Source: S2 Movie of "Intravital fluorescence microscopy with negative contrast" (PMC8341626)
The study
The authors image living, anaesthetised mice by two-photon microscopy after giving fluorescent tracers routinely used to label blood or lymphatic vessels, and examine what the tracer signal can reveal about tissue in which most cells carry no label.

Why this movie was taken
It is a second example, in a different mouse from the main figure, of tracer delivery to the bone marrow. 70 kDa FITC-dextran, a dye that does not enter cells, was injected into the tail vein and a bone marrow cavity was filmed. The mice are wild-type C57BL/6; marrow is viewed through the skull (calvarium). Green should be FITC-dextran. Blue is not defined for this movie, but is most likely the second harmonic signal from bone collagen, as elsewhere in the paper. Single panel, 340 x 170 µm (about 0.34 µm per pixel). It covers the first minute after injection, acquired at 30 frames per second; many frames in the file are repeats. No clock or scale bar is visible in the frames supplied.

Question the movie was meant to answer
Where and when does the injected dye appear in the marrow cavity, and how does its distribution change over the first minute?

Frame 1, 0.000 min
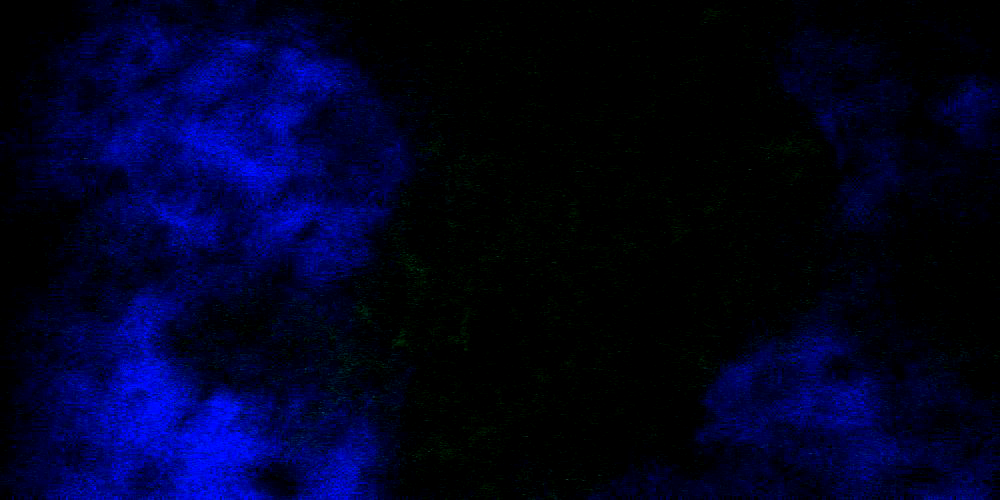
The marrow of the skull is a soft, blood-forming tissue packed into cavities within bone, and here it lies unlabelled before the tracer has visibly arrived. Bone collagen, which most likely produces the second harmonic signal, frames a cavity roughly 100-140 µm wide. The small dark gaps in the bone could be osteocyte lacunae or vascular channels. The marrow should hold densely packed haematopoietic and stromal cells, threaded by vessels, but none can be made out because nothing in it is labelled.

In other work, arterioles feed marrow capillaries that open into wide, thin-walled sinusoids, through which blood drains slowly and new blood cells leave. Sinusoidal endothelium is leakier than arteriolar endothelium, so 70 kDa dextran, which many continuous endothelia largely retain, can escape into the marrow interstitium. The injection therefore tests two steps: when plasma carrying dextran reaches these vessels, and how quickly it crosses their walls. Because cells exclude the dye, filled interstitium should outline them as dark shapes.

For now the cavity has only sparse, faint FITC-channel speckle, slightly denser beside the bone edge. It traces no continuous vessel, so it is probably detector noise and weak autofluorescence from marrow cells, although a trace of early dextran cannot be excluded.

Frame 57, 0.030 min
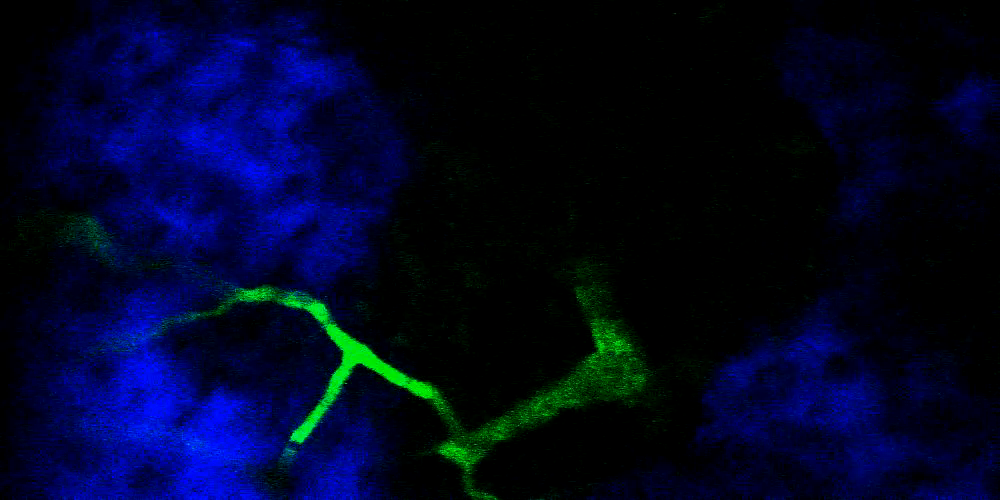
Dextran-carrying blood has now reached the marrow, entering first through narrow vessels beside and within the bone. A branched vessel about 5 µm wide becomes faintly visible about 1.2 s into the movie and is brightly filled by 1.8 s. Such rapid filling along its length fits plasma carried by flow, not diffusion. Its calibre and early, strong signal suggest a small arteriole (about 6 µm in skull marrow in other work, PMC7156750) or arterial capillary, although the frames show no wall cells to confirm this. Its fork and side branch brighten slightly before the stretch nearest the bone, so which limb brings the blood in is not settled.

A wider segment fills almost simultaneously inside the cavity, about 8 µm across near the feeder and nearly 15 µm further on, but stays dimmer, and its far end is the faintest part. It is probably the start of a sinusoid, where incoming plasma mixes with undyed blood; greater depth could also dim it. Faint vessels within the bone also carry dye by now.

The vessel edges are sharp and the surrounding marrow remains dark, so no leakage is evident yet. The earlier speckle has not developed into vessels, which supports noise or autofluorescence over early dextran.

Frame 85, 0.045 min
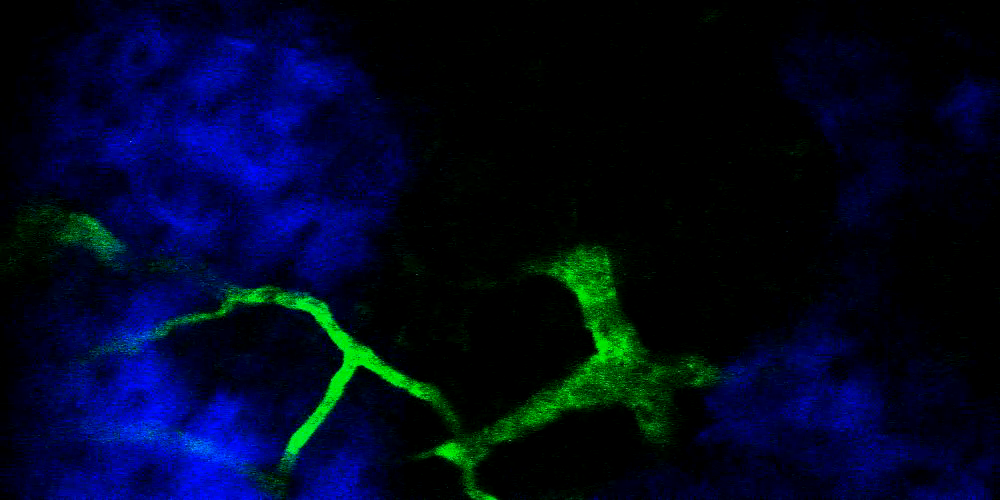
Dextran-carrying plasma is spreading through what is probably a branching sinusoid, while the narrow feeding vessels, already full, change little. Over about 0.9 s the wide segment brightens progressively. Its far limb, previously the faintest part, becomes one of its strongest, so late delivery, more than depth, explains its earlier dimness. New branches fill from the junction: one reaches about 20 µm toward the opposite bone within roughly 0.6 s, another runs beside it, and a thin one leaves the far limb. This gradual filling fits slower flow as blood enters a wider, branching channel.

Signal stays uneven within the lumen, strongest at the junction's inner corner and along one side of the far limb. Incoming plasma probably streams there before mixing, though unlabelled blood cells or an out-of-plane inlet could contribute.

The vessels within the bone, only faint at the last note, grow brighter as dye keeps arriving. The marrow between vessels remains dark, so the new signal follows blood flow, with no detectable leakage.

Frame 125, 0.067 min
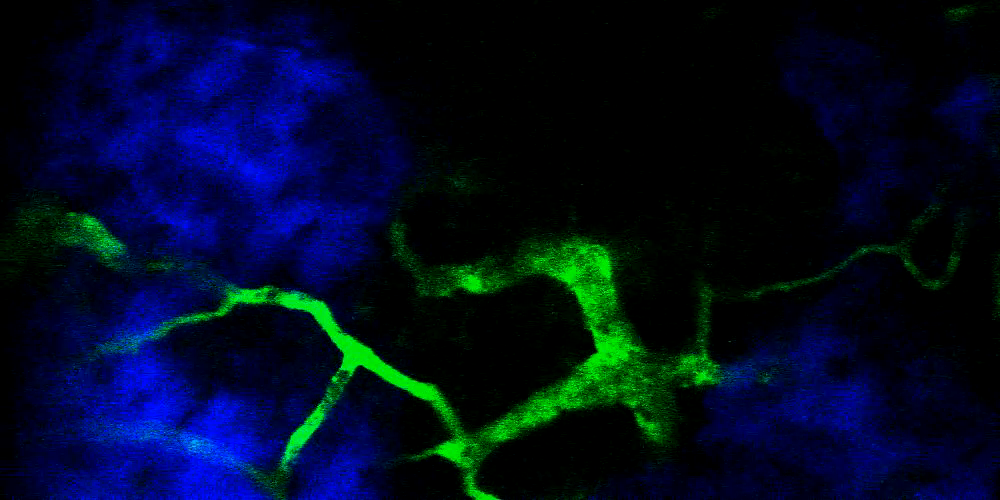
Dextran-carrying plasma is penetrating further into the marrow network, probably by more than one route. From the far limb of the presumed sinusoid, the dye front advances about 35-40 µm back toward the bone in roughly 0.7 s (near 50 µm/s). A narrower continuation then fills along the bone edge. A visible, stepwise front fits slow flow in a wide channel.

On the opposite side, a capillary-like vessel only about 3-4 µm wide appears. Its loop near the bone becomes clear before its middle stretch, and its junction with the sinusoidal branch then brightens. It is therefore probably a second inlet rather than an outflow, though uneven depth could mimic this order.

In the feeding vessel, a dark patch briefly occupies the fork, and another now lies in its side branch. These are probably passing blood cells excluding dextran. The marrow between vessels stays dark, so leakage remains undetectable after 4 s.

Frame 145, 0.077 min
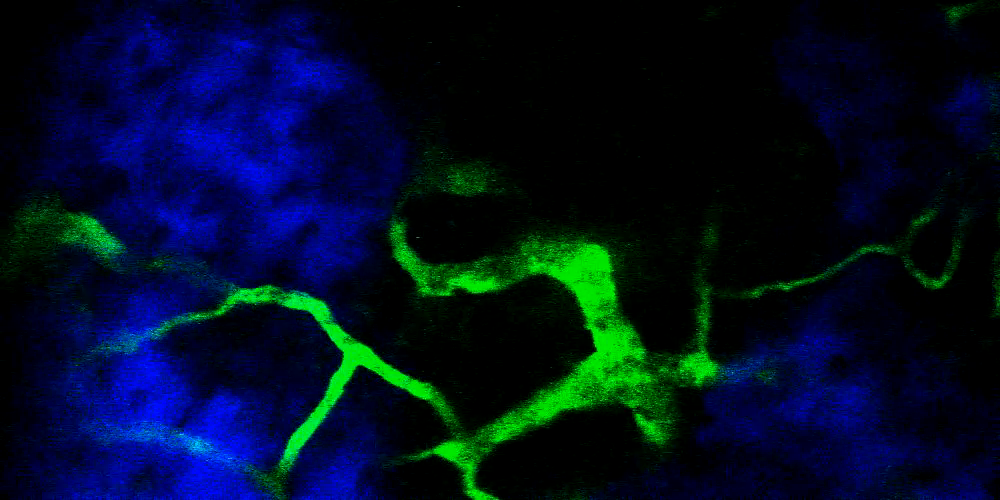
Blood is delivering dextran to the presumed sinusoid in uneven pulses, each raising the dye concentration further downstream. One bright slug of plasma fills the inlet segment at about 4.2 s, then brightens the junction and base of the far limb roughly 0.1 s later. That implies a few hundred µm/s, so flow near the inlet is probably faster than the earlier 50 µm/s front suggested; that front may partly reflect dilution in distal branches.

As the slug enters, the last stretch of the feeder is at its dimmest while the lower branch at the inlet is at its brightest. The slug therefore more likely came through the lower branch, making it a second supply, although a slug that had already left the feeder, followed by cell-rich blood, could look similar. The side branch's dark patch has cleared, and a brief gap crosses the thin capillary, both supporting passing blood cells.

The bone-edge continuation and a hazy segment beyond it brighten, as does the thin branch past the capillary junction. The marrow enclosed by these vessels stays dark, so dextran still appears intravascular.

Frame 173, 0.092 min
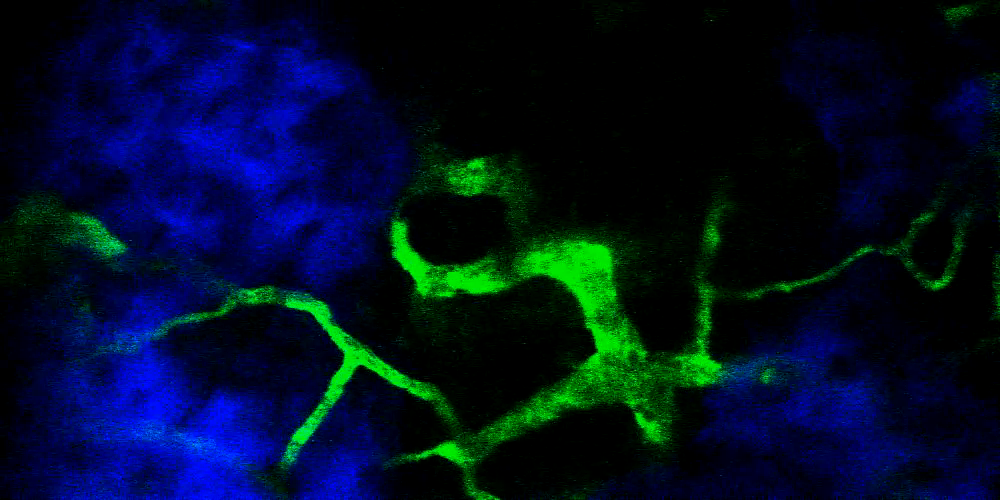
The most concentrated part of the dextran bolus appears to be passing out of the feeding vessels and into the distal sinusoidal network. Over 0.9 s the feeder and its side branch dim and become mottled, as does the sinusoid's inlet segment, while the far limb stays bright and its bone-edge continuation strengthens. Opposite changes upstream and downstream fit a travelling bolus followed by more dilute plasma. Passing blood cells probably add to the mottling. The vessel within bone fades over the same second, while the bone around it stays unchanged, so its dimming fits the same passage of dye.

The hazy segment beyond the continuation brightens, and a faint arm extends from it toward the far limb. The sinusoid thus nearly encircles an island of marrow about 35 µm across, probably packed with unlabelled cells. That island remains dark with a sharp edge, so no leakage is detectable there.

Brief gaps again cross the thin capillary and refill, supporting cells passing in single file.

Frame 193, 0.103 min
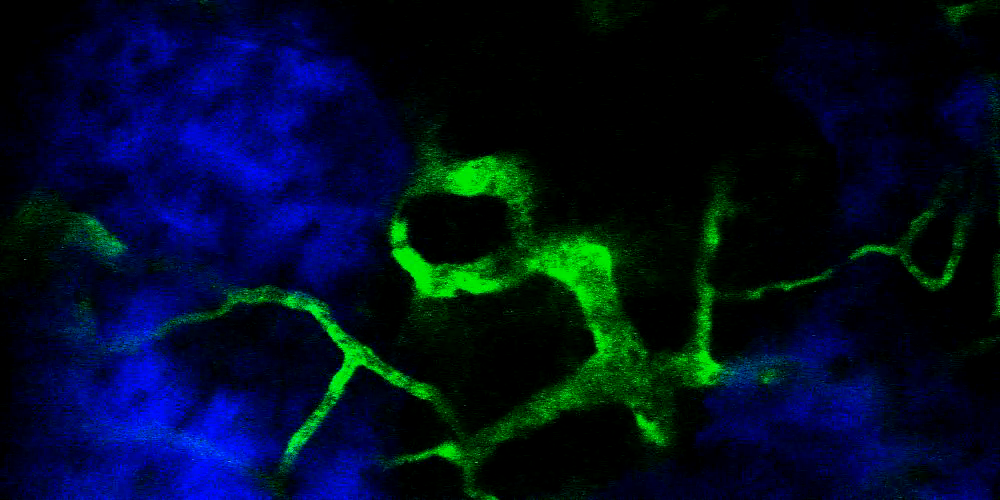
The trailing, more dilute blood is advancing through the sinusoid while dextran continues to build up further downstream. Over about 0.7 s the inlet segment and junction dim further, and the far limb, still bright at the last note, becomes duller and mottled near its base. Meanwhile the hazy segment beyond the bone-edge continuation strengthens, mostly in the last 0.1-0.2 s, and the arm beside the marrow island becomes clearer. This extends the bolus-passage pattern, with different vessels now at different stages of filling and dilution.

The vessels now appear to form a nearly closed ring around the island. Blood is unlikely to circle back to its own source, so both sides of the ring probably carry it toward an outlet out of plane, or the arm crosses the far limb at another depth.

A narrow dark gap cuts across the bone-edge continuation in the current frame, probably a blood cell excluding dextran. The island's interior stays dark, so leakage remains undetectable at 6 s.

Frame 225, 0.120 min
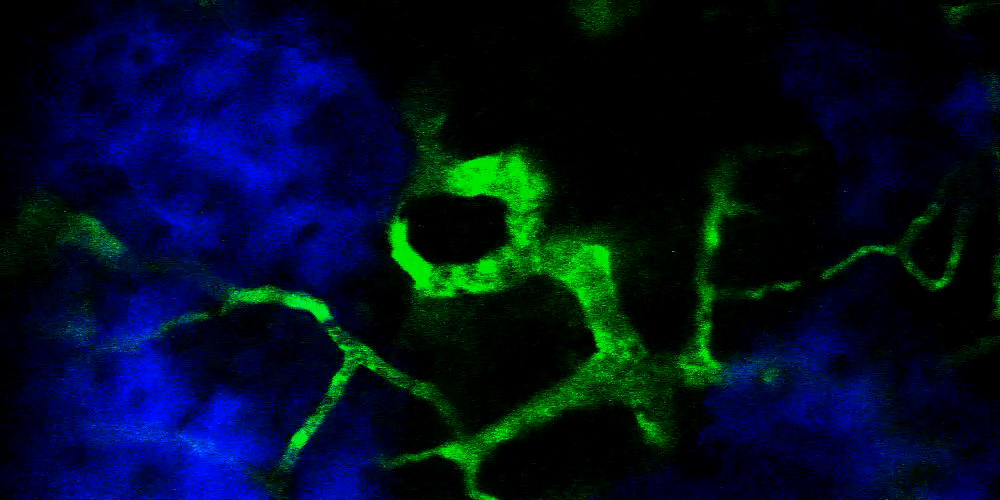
Dextran-carrying plasma is now sweeping down the arm beside the marrow island, from the once-hazy segment toward the far limb. Bright plasma reaches the top of the arm just after 6 s and its lower part by 6.8 s, roughly 15 µm at 20-25 µm/s, and mottling from blood cells then streams the same way. This fits slow sinusoidal flow. The last note's idea that both sides of the ring drain toward a shared outlet at its far side now looks less likely: the arm fills toward the far limb, so the outlet may lie out of plane near its foot, or the arm may cross at another depth.

A separate hazy vessel, deeper in the cavity, also appears at 6.3-7.1 s, while the marrow between it and the ring is still dark, so it probably has its own supply.

The lower side of the ring becomes mottled, probably with blood cells mixed into plasma. The bone-edge stretch looks uniform, but its signal is near the top of the display range, which could hide small cells. Dark gaps also cross the feeder near its fork, and faint side branches appear on the thin vessel beyond the capillary. The island interior remains dark and sharply edged, so leakage is still undetectable.

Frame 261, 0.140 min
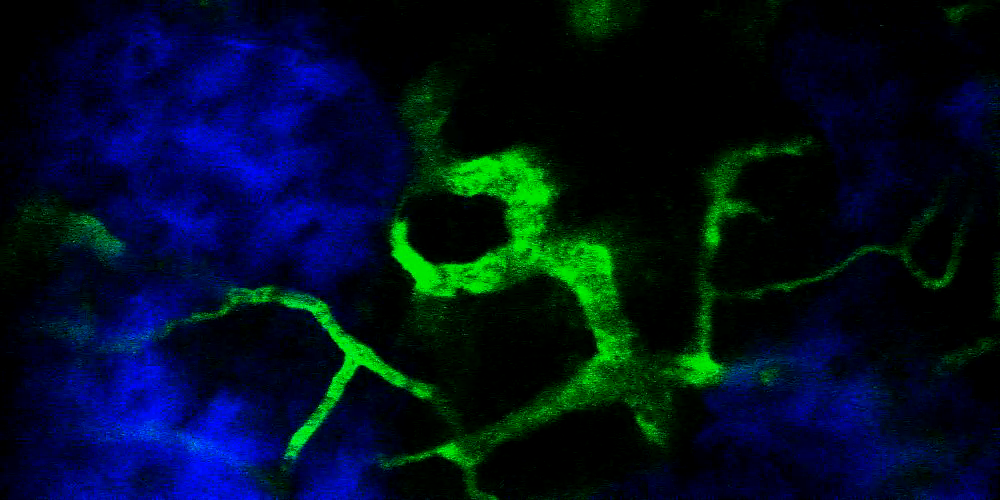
Dextran-carrying plasma is now filling more distal marrow vessels, while the tail of the bolus passes through their supply. Beyond the capillary junction, the thin vessel's hooked end and short side branch brighten over about 1.2 s, tracing roughly 30 µm toward the opposite bone. The capillary and its loop grow duller over the same period, fitting a travelling bolus.

Near the ring, a hazy vessel running away along the bone also becomes clearer. Because it fills after the ring, it is probably an outflow path, so the outlet need not lie near the arm's foot as I suggested; a separate late-filling vessel is also possible. The ring's upper side, previously bright and nearly uniform, becomes mottled, probably as blood cells enter, whereas the bone-edge stretch remains uniform.

Brief gaps still cross the feeder and capillary. Faint haze outside the ring, toward the feeder, changes little, favouring an out-of-focus vessel over leakage. The island stays dark, with no detectable leakage at 8.4 s.

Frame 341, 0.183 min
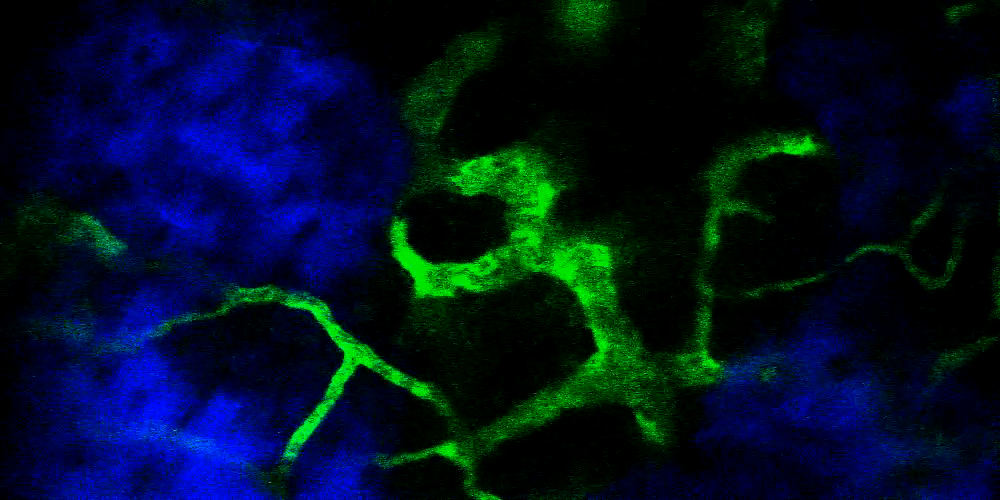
Dextran-carrying blood is now leaving the ring and reaching the slowest-filling marrow vessels. The dye front in the hazy vessel along the bone advances about 25-30 µm away from the ring over roughly 3 s, near 10 µm/s, and the vessel is still brightening. This supports an outflow path, probably a collecting sinusoid slightly out of focus. A broad, hazy vessel beyond the hooked vessel appears at about 9 s and becomes clearer by 11 s; its supply is not visible. The hooked end of the thin vessel also brightens while its base dims, continuing the bolus's movement downstream.

The feeder and the inlet segment fluctuate but no longer fade steadily. Arriving dextran may therefore be nearing a steadier level as it mixes through the circulation, with some recirculation possible.

Shifting dark patches in the ring and a gap in the capillary fit passing blood cells. In the island and in the marrow inside the hook, a very faint rise in signal begins, although the ring's own lumen has dimmed since 7 s. That is hard to explain as glare from the ring and may be the first dextran crossing the vessel walls, but it is only a few per cent of the lumen signal.

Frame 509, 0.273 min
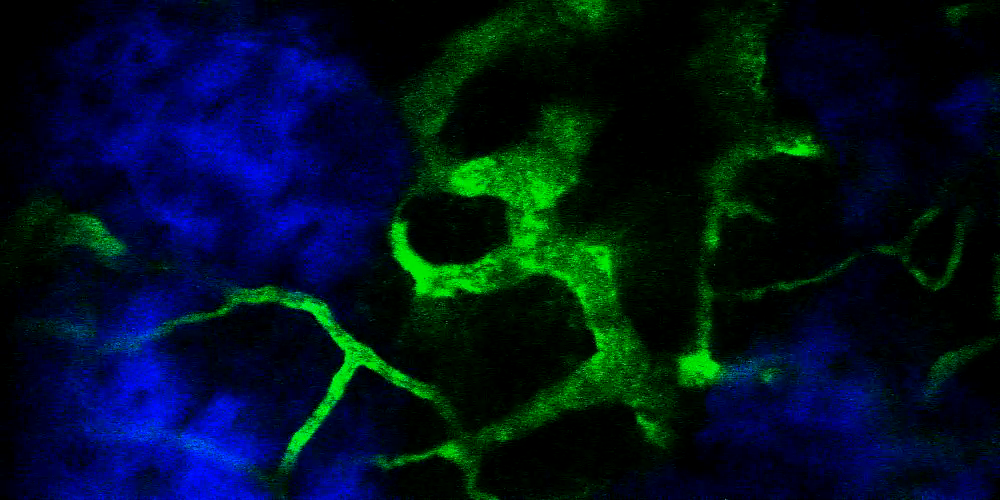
Dextran-carrying blood is now filling the wide, slowly perfused marrow channels, probably collecting sinusoids. From the ring's upper side, a broad hazy extension spreads about 20 µm deeper into the cavity over roughly 5 s, much slower than the earlier fronts, and mottling drifts along it in the same direction at about 10 µm/s. The vessel along the bone strengthens and joins the deeper hazy vessel, and another broad channel near the hooked vessel becomes clearer. Drifting mottling and vessel-like paths favour slow flow in large lumens over leakage for these channels.

At the feeder's fork, dark gaps cross the continuing branch near 11.9 s; by 12.8 s that branch is bright while the side branch has darkened. Blood cells and plasma are probably dividing unevenly there from moment to moment.

The capillary junction brightens into a compact plasma-rich pocket while its link to the sinusoid dims, perhaps because cells slow its clearance.

Outside the vessels, dextran is probably beginning to leak. Faint signal has risen in the island, inside the hook and between feeder and far limb to about 4-7% of the sinusoid's level, while the lumen itself is steady or dimmer.

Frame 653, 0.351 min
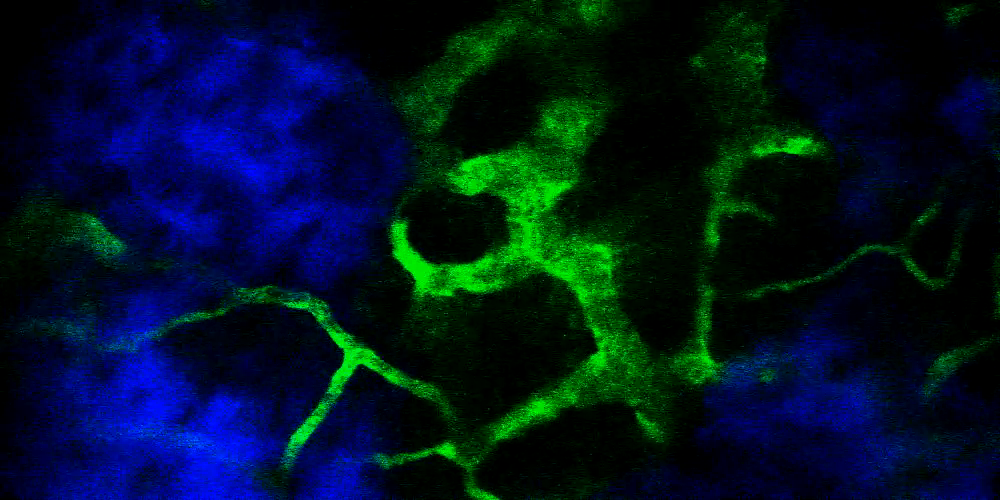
The feeding vessels and ring have reached a fluctuating, near-steady state, but the slowest channels are still filling. The hazy extension from the ring's upper side keeps advancing into the cavity, and marrow vessel about 30 µm beyond the ring brightens between 18 and 21 s. The plasma pocket at the capillary junction shrinks within about 0.8 s, and its faint link to the sinusoid becomes clearer by about 18-19 s. This supports the capillary as a second inlet and a brief hold-up there, probably by blood cells. Gaps shift along the capillary beyond it, as before.

In the main inlet segment, a bright slug of plasma appears by 21.1 s after several dimmer seconds, so delivery remains uneven. The far limb also brightens along its inner side, fitting plasma streaming without full mixing.

Along the bone edge, the ring stays bright while its other parts remain mottled; near-maximal signal there could hide small cells.

The island, the marrow inside the hook and the marrow between feeder and far limb all keep gaining faint signal, now about 5-10% of the lumen's. Because the sinusoid itself is no brighter, slow escape of dextran is likelier than out-of-focus glare.

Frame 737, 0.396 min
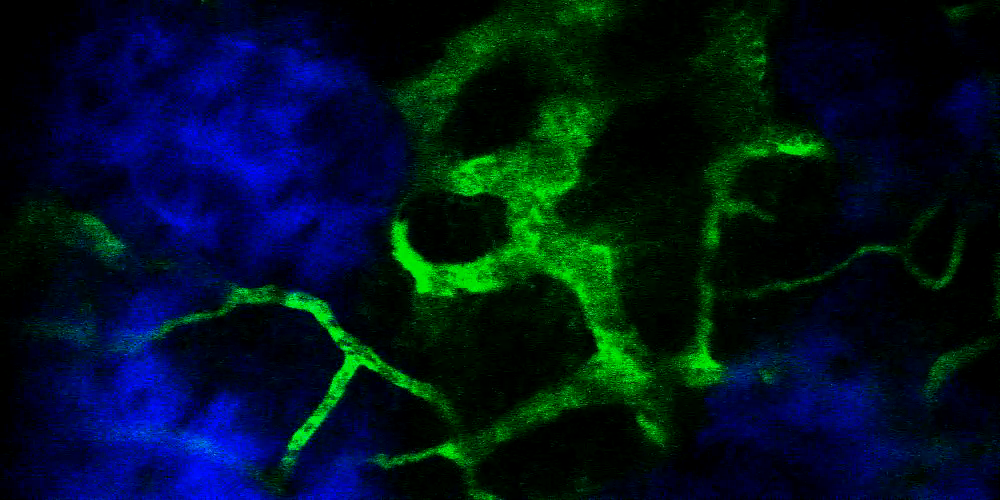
Blood keeps reshuffling dextran within filled vessels while the last channels go on filling. Deeper in the cavity, the extension from the ring brightens further and begins to merge with the broad vessel at the cavity's far side. The bright plasma slug in the main inlet segment is gone within about 0.45 s, fitting fast flow there. The segment then stays fairly dim, but by 23.8 s a compact plasma-rich patch forms at the junction and the base of the far limb, so delivery remains uneven.

Just before that junction, a dark patch about 5-6 µm across appears near 22.2 s and persists, creeping only a few µm, until 23.2 s. If it is one blood cell, it is moving far more slowly than the plasma, perhaps a leukocyte interacting with the wall; successive cells passing there could look alike.

The feeder becomes more spotted, and single gaps again cross and clear from the thin capillary. Its plasma pocket strengthens again, so hold-up there seems intermittent. Small dark patches also mark the ring's upper lobe, probably slow-moving cells. The island and the marrow beside the far limb continue to brighten faintly, most at their margins, consistent with slow dextran leakage.

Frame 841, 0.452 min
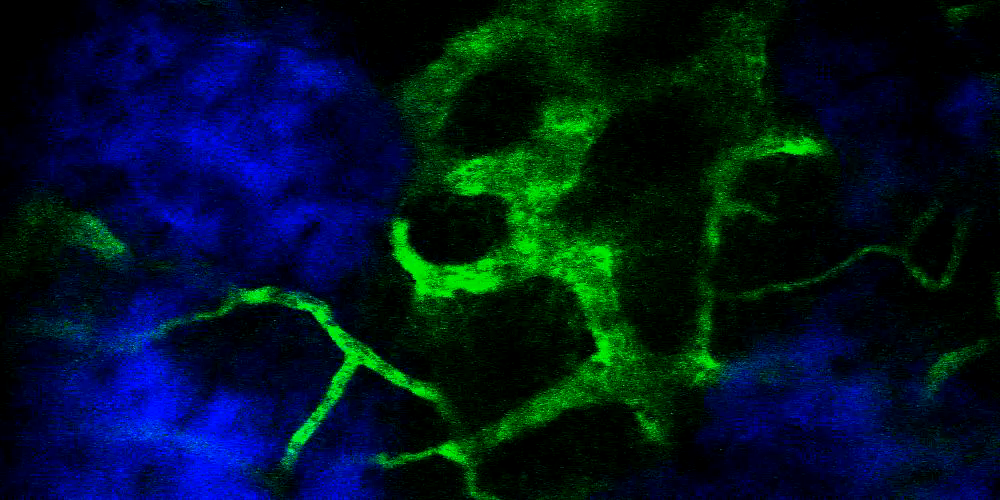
Blood is opening a late route across the deeper cavity while it continues to divide unevenly at the feeder's fork. A faint strand between the ring's extension and the broad channel near the hooked vessel begins to carry dye, roughly doubling in signal between 24 and 27 s.

Near 26.0 s the feeder's continuing branch carries nearly uniform bright plasma and the top of the side branch darkens; by 26.5 s the side branch is bright again and the continuing branch mottled. Red cells and plasma probably enter the two branches unequally at such moments.

At about 24.3 s the inlet segment brightens while the feeder's last stretch is dim, and the lower branch at the inlet is bright. That lends some support to the lower branch as a second supply, although a fast slug from the feeder could already have passed between frames.

The broad plasma patch at the junction breaks up, with a dark spot there near 24.9 s, and by 26.5-27.1 s a bright band hugs the inner corner and lower inner wall of the far limb, supporting incompletely mixed plasma streaming. The capillary's plasma pocket shrinks again. Signal between vessels is still climbing slowly, fitting continued escape of dextran.

